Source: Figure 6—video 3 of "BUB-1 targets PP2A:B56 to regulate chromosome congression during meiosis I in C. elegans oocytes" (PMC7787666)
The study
The authors dissect fertilised C. elegans oocytes and film the first meiotic division live on a spinning-disk confocal microscope, to study where PP2A is found and what it does. PP2A has a catalytic, a scaffold and a regulatory subunit; PAA-1 is the only scaffold subunit in the worm.

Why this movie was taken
It compares a wild-type oocyte (top row) with an oocyte whose endogenous kinase BUB-1 carries S283A, serine 283 changed to alanine so that this site cannot be phosphorylated (bottom row). Columns: GFP::PAA-1 (grey; reports the PP2A scaffold), mCherry::histone (grey; chromosomes), and merge (GFP green, histone magenta). Frames are maximum-intensity projections; the GFP channel is marked as despeckled. The printed clock runs from -20 to 240 s, where 0 is metaphase I, the last frame before chromosome separation is seen. Scale bar 10 µm.

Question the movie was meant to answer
Where is GFP::PAA-1 during meiosis I, and does its distribution or the behaviour of the chromosomes differ between wild type and BUB-1 S283A?

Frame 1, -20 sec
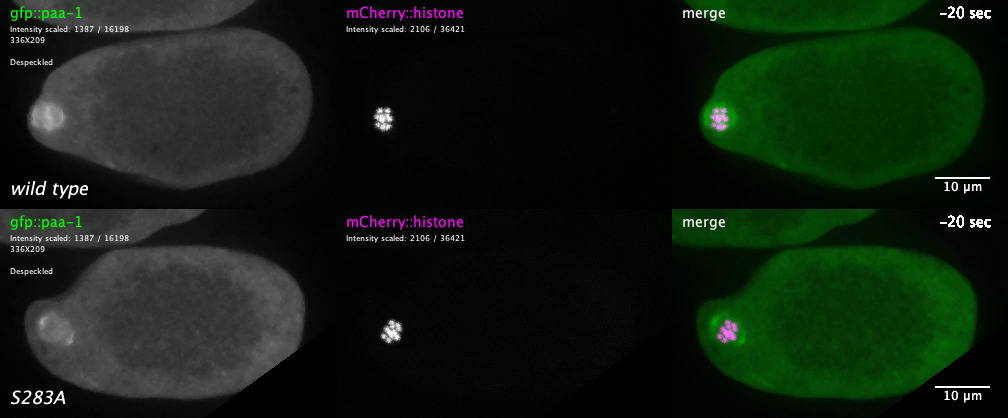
Each fertilised oocyte is completing meiosis I, which must separate the homologous chromosomes of six bivalents and discard one set into a polar body. Worm oocytes lack centrosomes, so the spindle assembles around the chromosomes, close to the cortex. From other work, BUB-1 sits on the cup-shaped kinetochores and in the ring complex around each bivalent's middle, and PP2A counteracts kinases that control chromosome alignment and separation. B56-type regulatory subunits bind short LxxIxE motifs, often more tightly when these are phosphorylated. S283A therefore probably weakens one route by which BUB-1 recruits PP2A. Because PAA-1 is the only scaffold, it reports PP2A holoenzymes with any regulatory subunit, so a pool not recruited through BUB-1 should remain.

At 20 s before metaphase I ends, both oocytes hold their bivalents in a compact cluster at one end, with no separation. Wild-type PAA-1 fills a nearly round spindle region about 6.5 µm across at roughly twice its cytoplasmic level, and is brightest in a band among the paired chromosomes, where ring complexes would lie. The mutant's spindle region is a longer oval, about 7.6 by 4.9 µm, with no such band: PAA-1 over its chromosomes is only about 1.5 times cytoplasm. It is strongest in two patches at opposite ends of the oval, probably the spindle poles. The wild-type region has ends of similar brightness, so S283A seems to spare a pole-like pool while losing the chromosome-associated one. Spindle tilt and projection could contribute, and this is one oocyte per genotype.

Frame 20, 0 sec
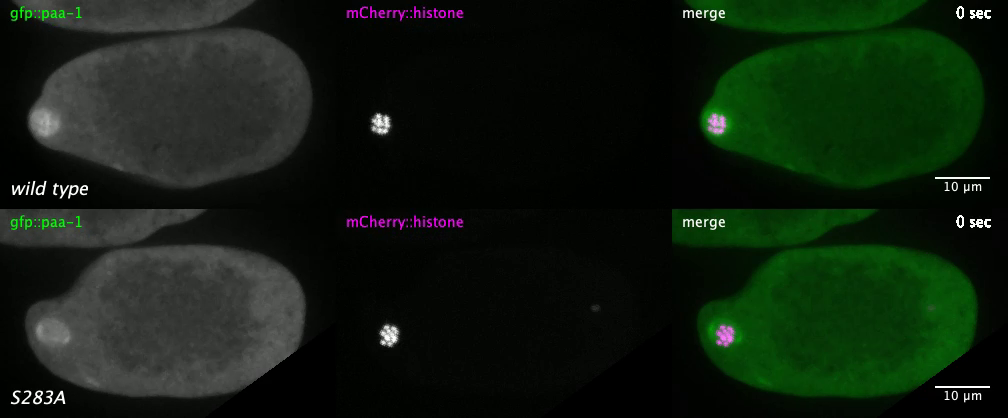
Both oocytes are at the end of metaphase I, and their homologues are still held together: each histone cluster stays compact with no gap opening. In other work, APC/C activation leads to loss of cyclin B and securin, freeing separase to cut cohesin between homologues. That switch is probably under way here, but neither marker reports it.

Both spindles are shortening. The wild-type PAA-1 region contracts slightly, from about 6.5 by 6.2 to 6.0 by 5.5 µm, and its chromosomes shift about 1 µm, mostly sideways. The S283A oval shortens from about 7.6 to 6.7 µm and its long axis turns by roughly 15°. This fits the shortening and rotation that bring worm oocyte spindles perpendicular to the cortex around anaphase onset (PMC7571700, PMC10775986), though a single time step cannot exclude tilt.

Wild-type PP2A remains concentrated among the chromosomes. In S283A the two end patches dim but still outshine the weak signal over the chromosomes, so the difference persists to anaphase onset while the chromosomes look similarly clustered. The faint histone spot newly visible at the mutant's opposite end is probably the sperm chromatin entering the imaged volume.

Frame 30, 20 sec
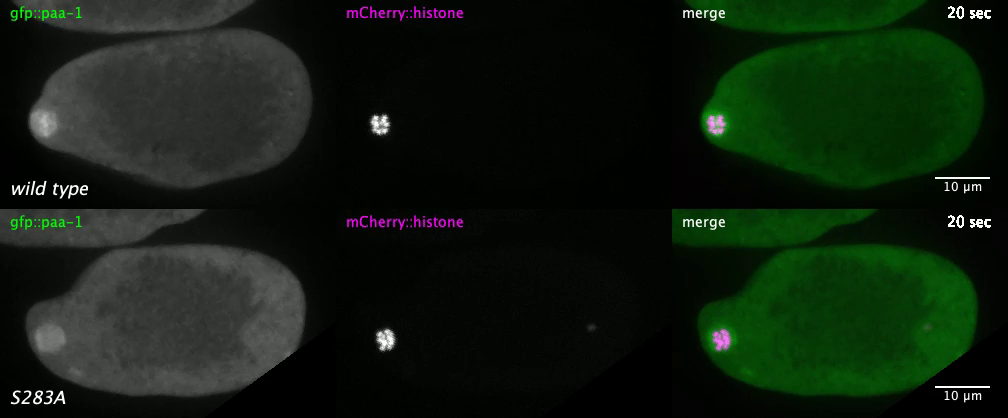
Homologue separation is probably just beginning. By the clock's definition this is the first anaphase interval, and the wild-type chromosomes now sit in two side-by-side groups with a narrow, incomplete gap, as expected if separase has begun cutting cohesin between homologues. The S283A cluster hints at a similar split, but its overlapping chromosomes leave this uncertain. Neither oocyte shows clear poleward travel yet.

The mutant spindle region changes more. Its PAA-1 oval keeps shortening, from about 6.7 to 5.6 µm, and becomes nearly round; its axis appears to turn by roughly another 25°, its end patches fade into a nearly even disc, and the chromosomes shift by just under 1 µm, both sideways and toward the nearby end. This continues the spindle shortening and rotation already seen before anaphase; the end patches may have faded partly because the spindle turned. Wild-type PAA-1 stays brighter and peaks along the opening gap between the two chromosome groups, so S283A still appears to lack much of the chromosome-associated PP2A while retaining a diffuse spindle pool.

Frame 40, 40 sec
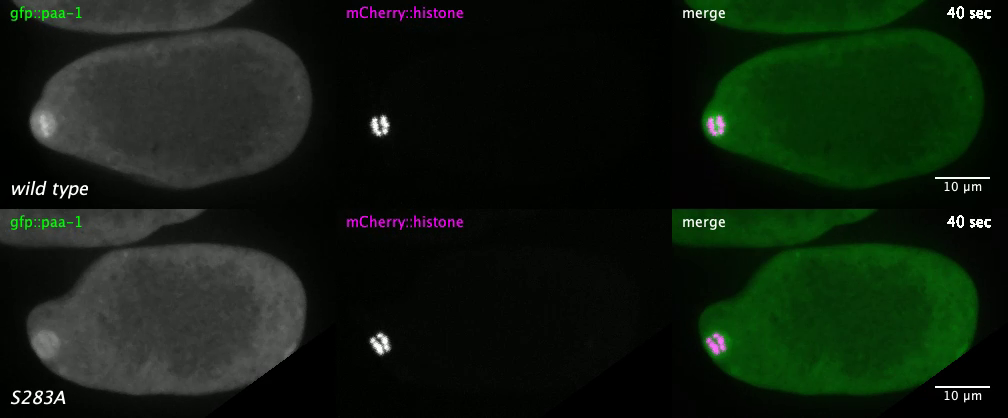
Both oocytes are now in early anaphase I, and homologues separate in wild type and S283A on a similar schedule. Wild-type chromosomes form two parallel plates with a clear gap, and the formerly ambiguous S283A cluster also resolves into two plates, tilted but comparably spaced, about 1.5 to 1.6 µm between centres. Cohesin between homologues has therefore probably been cut in both. Anaphase onset itself apparently does not need this phosphosite, although small errors could be hidden by projection.

Wild-type PP2A is already gathering between the homologues: PAA-1 forms a bright bar along the gap, about 2.6 times cytoplasm, and is lower over the plates themselves. S283A keeps a dim disc, about 1.7 times cytoplasm, with no comparable bar, so the deficit persists into anaphase.

The S283A spindle moves roughly 1 µm further toward the nearby cortex, and its plates separate along an axis about 60° from that of the PAA-1 oval at -20 s. This supports spindle rotation and docking for polar body formation.

At the mutant's far end, the presumed sperm chromatin travels about 3.5 µm further along the end, as in the previous interval, and almost fades from view. Cytoplasmic streaming, which is known to carry sperm DNA in worm meiotic zygotes (PMC11288632), is probably moving it out of the imaged volume.

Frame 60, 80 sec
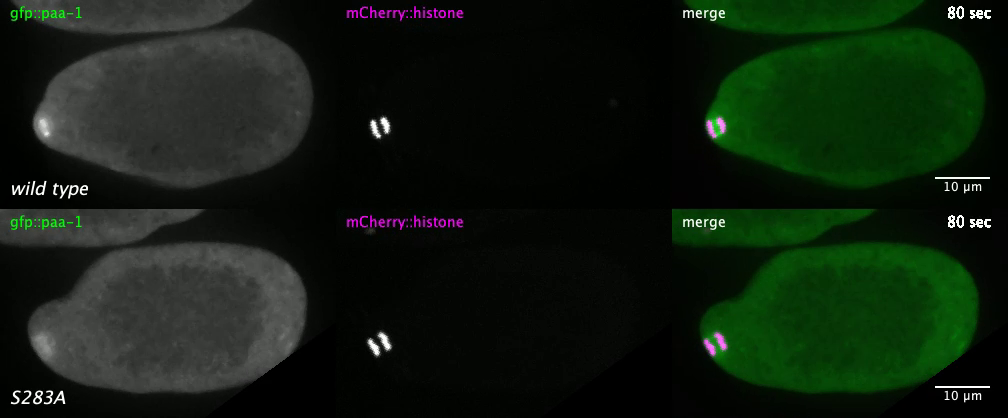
PP2A is now concentrating between the separating homologues as the spindle-body pool fades. In wild type, the PAA-1 bar already present in the gap tightens while the surrounding disc disappears, and its brightest points gain intensity through 80 s. In other work, BUB-1 and other central-spindle proteins occupy the zone between the homologues while microtubules fill it (PMC6679583), so PP2A is probably following these partners, although neither microtubules nor BUB-1 is marked.

S283A follows one step later: a stripe appears between its plates at 60 s and its disc fades by 80 s, but PAA-1 there reaches only about 1.9 times cytoplasm against 2.7 in wild type. The mutation therefore does not abolish this relocation, and other recruitment routes probably contribute, but the BUB-1 site seems to supply much of the concentrated pool.

Both sets of homologues move apart slowly, to about 2.0 µm in wild type and 2.3 µm in S283A, and condense into smooth, parallel plates. Segregation still looks equivalent, with no visible lagging chromosomes. The faint histone spot at the wild type's far end is probably sperm chromatin.

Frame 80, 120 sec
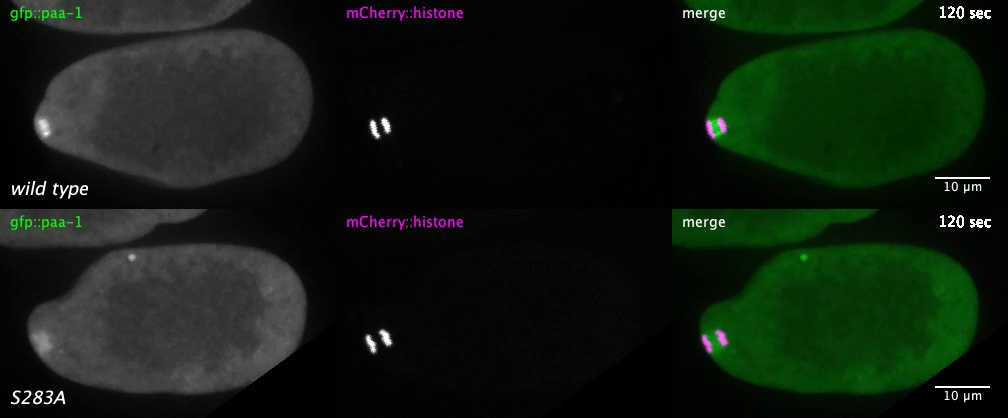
Anaphase I continues, and the PP2A pool between the separating homologues reaches its highest level. Wild-type PAA-1 rises to about 2.9 times cytoplasm at 100 s and stays near that level at 120 s, as a compact bar containing several brighter foci. S283A also rises slightly, to about twice cytoplasm, but as a broader and more diffuse patch. The mutant therefore builds up this pool at about the same time as wild type but to a lower level, which points to weaker recruitment more than to a delay.

The homologues keep separating slowly, to about 2.25 µm in wild type and 2.9 µm in S283A, with the mutant's outer plate edging toward the cortex. In other work, central-spindle microtubules push the chromosomes apart at this stage. The mutant's separation is therefore clearly not slowed, and its lead could reflect spindle tilt. Both sets remain compact, with no visible laggards.

A bright PAA-1 particle appears near the mutant's cortex at 120 s. It lacks histone, so it is not detectably chromosomal. It is probably a cytoplasmic particle or aggregate carried into the imaged volume; wild-type oocytes of this study contain similar particles.

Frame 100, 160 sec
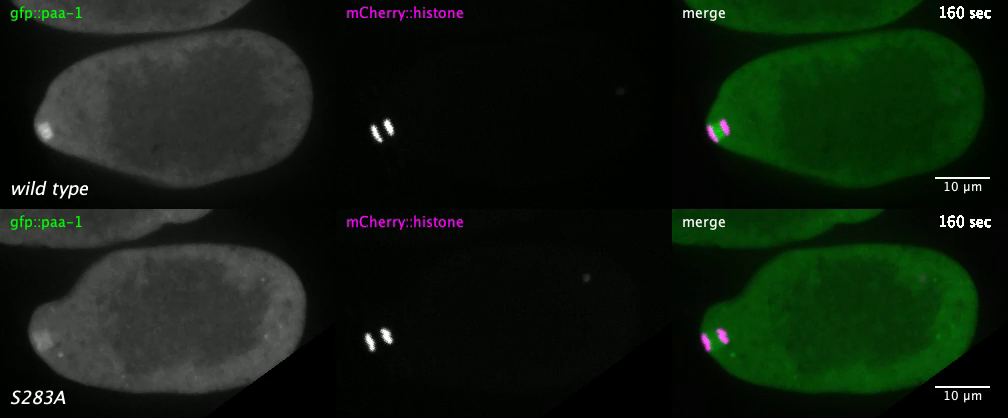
Both oocytes are in mid-to-late anaphase I, and PP2A now spreads through the lengthening gap as the homologues move apart. In wild type, the PAA-1 foci give way to a broader, more even block that fills the space between the plates by 160 s and remains about 2.6 times cytoplasm. This looks like redistribution along the central spindle more than wholesale loss, perhaps as the ring-complex proteins spread or disassemble, though spindle tilt could smooth the foci. S283A falls to about 1.7 times cytoplasm in the same place, so the deficit persists.

Plate spacing grows to roughly 2.6 µm in wild type and 3.2 µm in S283A, with the outer sets close to the cortex. Chromosome separation still does not visibly depend on this site, and neither oocyte has pinched off a polar body.

The mutant's bright cortical particle is gone by 140 s, consistent with something passing through the imaged volume. A histone spot reappears at the mutant's far end, probably the sperm chromatin, supporting the view that it had only moved out of view.

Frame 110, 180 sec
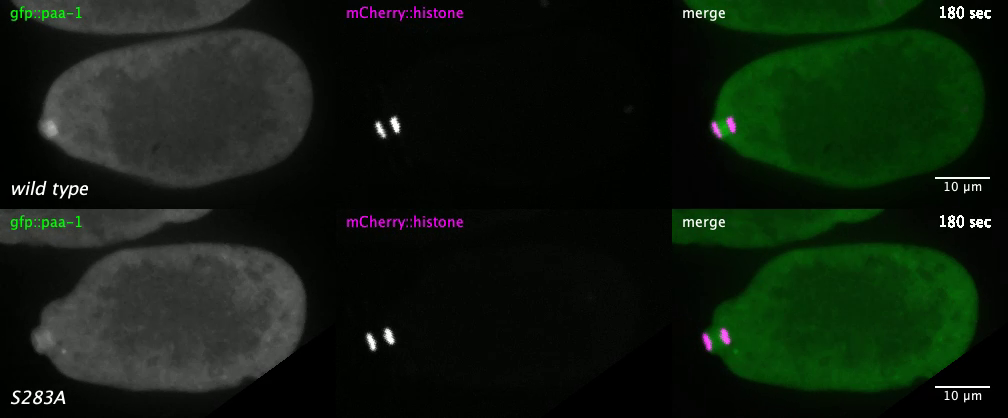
Both oocytes are now starting to shape the first polar body. The cortex draws in beside the spindle, leaving the outer chromosome set in a small bud: S283A has a distinct knob with shoulders on both sides, while the wild type has a subtler narrowing. The outer plates do not advance, and in wild type the tip and both plates even shift inward by about 1 µm, so the cortex is probably reshaping around the spindle. In other work, polar body formation is described as bleb-like: actomyosin contracts around a locally weakened patch of cortex, which pockets outward (PMC7571700). Neither bud has closed.

Separation continues, to about 2.9 µm in wild type and 3.4 µm in S283A. Wild-type PAA-1 still fills the gap but dims to about 2.3 times cytoplasm. The cytoplasmic signal holds steady, so this is probably PP2A leaving the central spindle, not bleaching. The mutant falls to about 1.4 times cytoplasm, so budding can start despite the PP2A deficit.

The presumed sperm chromatin in S283A moves on in the same direction as before and nearly fades from view, probably carried by streaming.

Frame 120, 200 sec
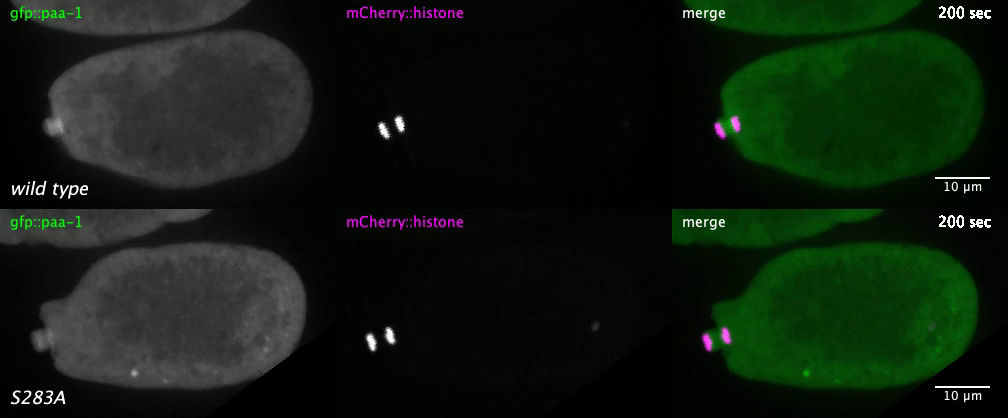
Both oocytes now raise the first polar body as a clear bud, as the cortex sinks around the spindle. The wild type changes most: its subtle narrowing becomes a small knob with indentations on both sides, while both plates retreat inward by under 1 µm. The S283A furrows deepen, and a rounded cortical bulge stands out beside its bud. Plate spacing grows by 0.2 to 0.3 µm, to about 3.15 µm in wild type and 3.55 µm in S283A, but neither outer plate moves outward, so inward pull of the cortex probably exposes the bud more than chromosomes pushing out. The outer plates sit inside the buds and the inner ones near their bases, with no sign of closure. In other work, the contractile ring descends past the outer chromosome set and constricts between the two sets (PMC7571700).

Wild-type PAA-1 still spans the space between the plates but dims further, to about 1.8 times cytoplasm, and is now brightest beside the inner plate. In S283A the signal splits into two weak patches, one in the bud and one beside the inner plate, each about 1.4 times cytoplasm, while the zone between them is close to cytoplasm. Budding thus progresses despite the PP2A deficit. The mutant's presumed sperm chromatin and bright, histone-free PAA-1 particles enter view, probably carried by cytoplasmic flow.

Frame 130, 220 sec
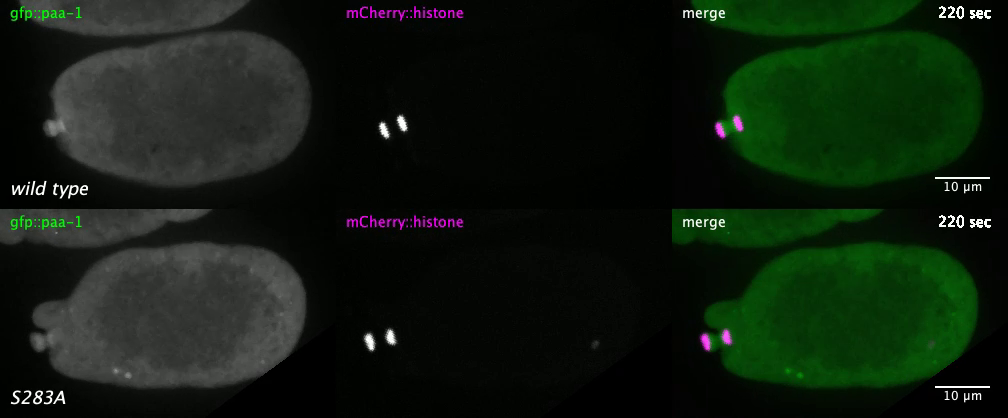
Both oocytes now seem to be constricting the first polar body's neck between the two chromosome sets. The bud narrows into a waist between the plates, from roughly 3.5 to just under 3 µm wide in both, as expected if the contractile ring is closing there, although neither neck is visibly severed. The chromosomes also separate further, to about 3.5 µm in wild type and 3.9 µm in S283A, mostly because the inner set moves inward in wild type and both sets move apart in the mutant.

The mutant's cortical bulge swells into a rounded, chromosome-free bleb with PAA-1 at cytoplasmic level. Actomyosin contraction probably drives cytoplasm into a weak patch of cortex. Control worm oocytes form shallow ingressions across the whole cortex during anaphase (PMC10569601), so the cortex is generally contractile now, and one mutant cell cannot tie this bleb to S283A. Two PAA-1 particles lie nearer the bud end; if they are the earlier pair they have moved about 3.5 and 7 µm, suggesting flow along the cortex.

Wild-type PAA-1 continues through the narrowing neck at about 1.6 times cytoplasm and is slightly brighter on either side, in the bud and beside the inner plate. S283A keeps weak patches on both sides but little at the neck, so constriction appears to proceed despite the PP2A deficit. The thin neck also holds less material to image, which would lower its signal in both.

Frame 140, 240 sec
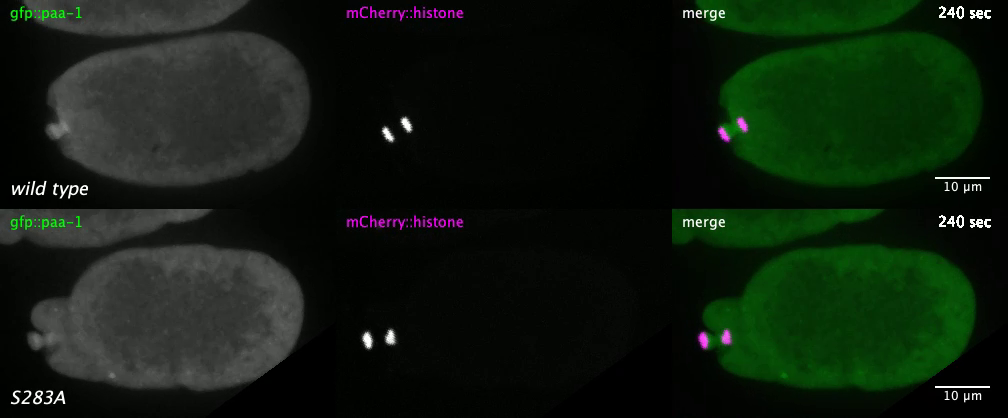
Both oocytes carry polar body formation further, but neither shows clear abscission by the end of the movie. The chromosomes are still separating at an undiminished pace, about 0.3 µm per 20 s, to about 3.85 µm in wild type and 4.2 µm in S283A, so central-spindle elongation has probably not finished. The plates stay compact on either side of the neck. The wild-type cortex indents more deeply beside its bud, and both plates tilt and shift by about 1 µm, probably as cortical contraction pulls unevenly on the bud. The mutant's neck thins further, to a little over 2 µm, while the wild type's stays near 3 µm.

The mutant's cortex deforms more: its bleb broadens, a groove sharpens behind it, and small indentations appear along the flanks. This suggests actomyosin contraction well beyond the neck, though one oocyte cannot link it to S283A. The presumed sperm chromatin and one PAA-1 particle leave view, probably with cytoplasmic movement.

Wild-type PAA-1 remains enriched through the neck and on both sides of it, while S283A keeps weak patches in the bud and beside the inner plate but is near cytoplasmic level at the neck. Overall, S283A lowers chromosome-associated and central-spindle PP2A without visibly impairing homologue separation here; subtler alignment or timing defects would need more oocytes.

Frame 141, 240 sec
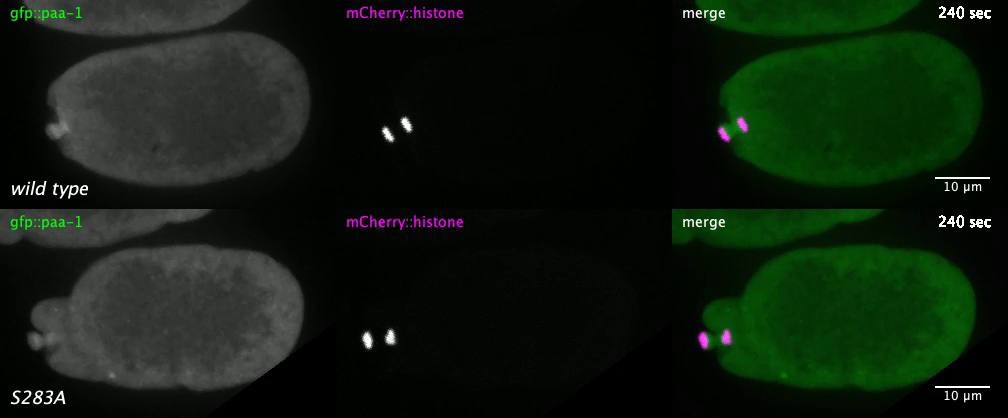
Neither oocyte changes here: the clock still reads 240 s, and the chromosome plates, bud necks, mutant bleb and PAA-1 pattern are all the same as before. This is the final time point repeated, so the stillness does not mean that chromosome movement or cortical contraction has stopped. Whether either polar body finishes abscission remains unknown.

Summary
In meiosis I, separase cuts the cohesin joining homologues, a spindle without centrosomes separates them, and the cortex expels one set into a polar body. PP2A, reported by its scaffold PAA-1, balances kinases in this process.

From -20 to 0 s, both oocytes hold compact bivalents near one end, and PAA-1 fills the spindle region, more strongly among wild-type chromosomes than in S283A. Both spindle regions shorten, and the S283A one turns through roughly 60° between -20 and 40 s as it nears the cortex. Separation is suggested at 20 s and clear in both by 40 s.

By 40 s, wild-type PAA-1 forms a bar between the separating homologues. It peaks at 100 to 120 s, at nearly three times cytoplasm, and by 160 s fills the widening gap. S283A builds up only about twice cytoplasm there. The cortex draws in around the outer chromosomes from about 180 s, exposing a bud by 200 s, and the necks narrow from 220 s. By 240 s plate spacing reaches about 3.85 µm in wild type and 4.2 µm in S283A and is still growing, without visible abscission.

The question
The movie answers the localisation question clearly for this pair and the chromosome question partly. Wild-type PAA-1 starts on the spindle and among the chromosomes (-20 to 20 s), concentrates between homologues (40 to 160 s), then dims but persists through the neck and on both sides of it (200 to 240 s). S283A keeps a diffuse spindle pool, strongest at the two ends of the spindle at -20 s, but has less at the chromosomes and later between them. Identical printed scaling and equal cytoplasmic signal near the spindle support the comparison, and the total signal hardly bleaches.

Both genotypes separate homologues by 40 s without visible laggards. S283A oocytes in two companion movies also reach a similar spacing to their wild-type partners (about 3.5 to 3.9 µm at 200 to 220 s). One oocyte each here, 20 s sampling and projection cannot exclude subtle defects, and BUB-1 abundance is not shown.

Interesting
1. PAA-1 marks both ends of the mutant spindle at -20 s about as brightly as the wild-type ends. A pool independent of S283, probably at the spindle poles, could explain this. In the companion S283A movie the B56 subunit PPTR-2 shows an even disc without bright ends at -20 s, which hints at another regulatory subunit but is a different oocyte and spindle view. I am moderately sure the pool is real but unsure of its identity. Imaging tagged B55 and B56 subunits with tubulin in S283A, and depleting each subunit, would test it.

2. Wild-type PAA-1 persists through and beside the narrowing neck (200 to 240 s), where S283A keeps only weak patches in the bud and beside the inner plate. PP2A could act there in central-spindle disassembly or abscission, or simply be left over. Persistence is fairly certain; function is speculative. Longer movies with tubulin and contractile-ring markers in both genotypes would help.

3. The mutant's cortex forms a large bleb and flank indentations (200 to 240 s). Altered contractility is possible, but normal variation or compression during dissection is at least as likely: two other S283A oocytes in companion movies form no comparable bleb by 200 to 220 s. My confidence in a link is low. Blinded scoring of many oocytes with myosin and membrane markers, plus RhoA-pathway depletion, would test it.

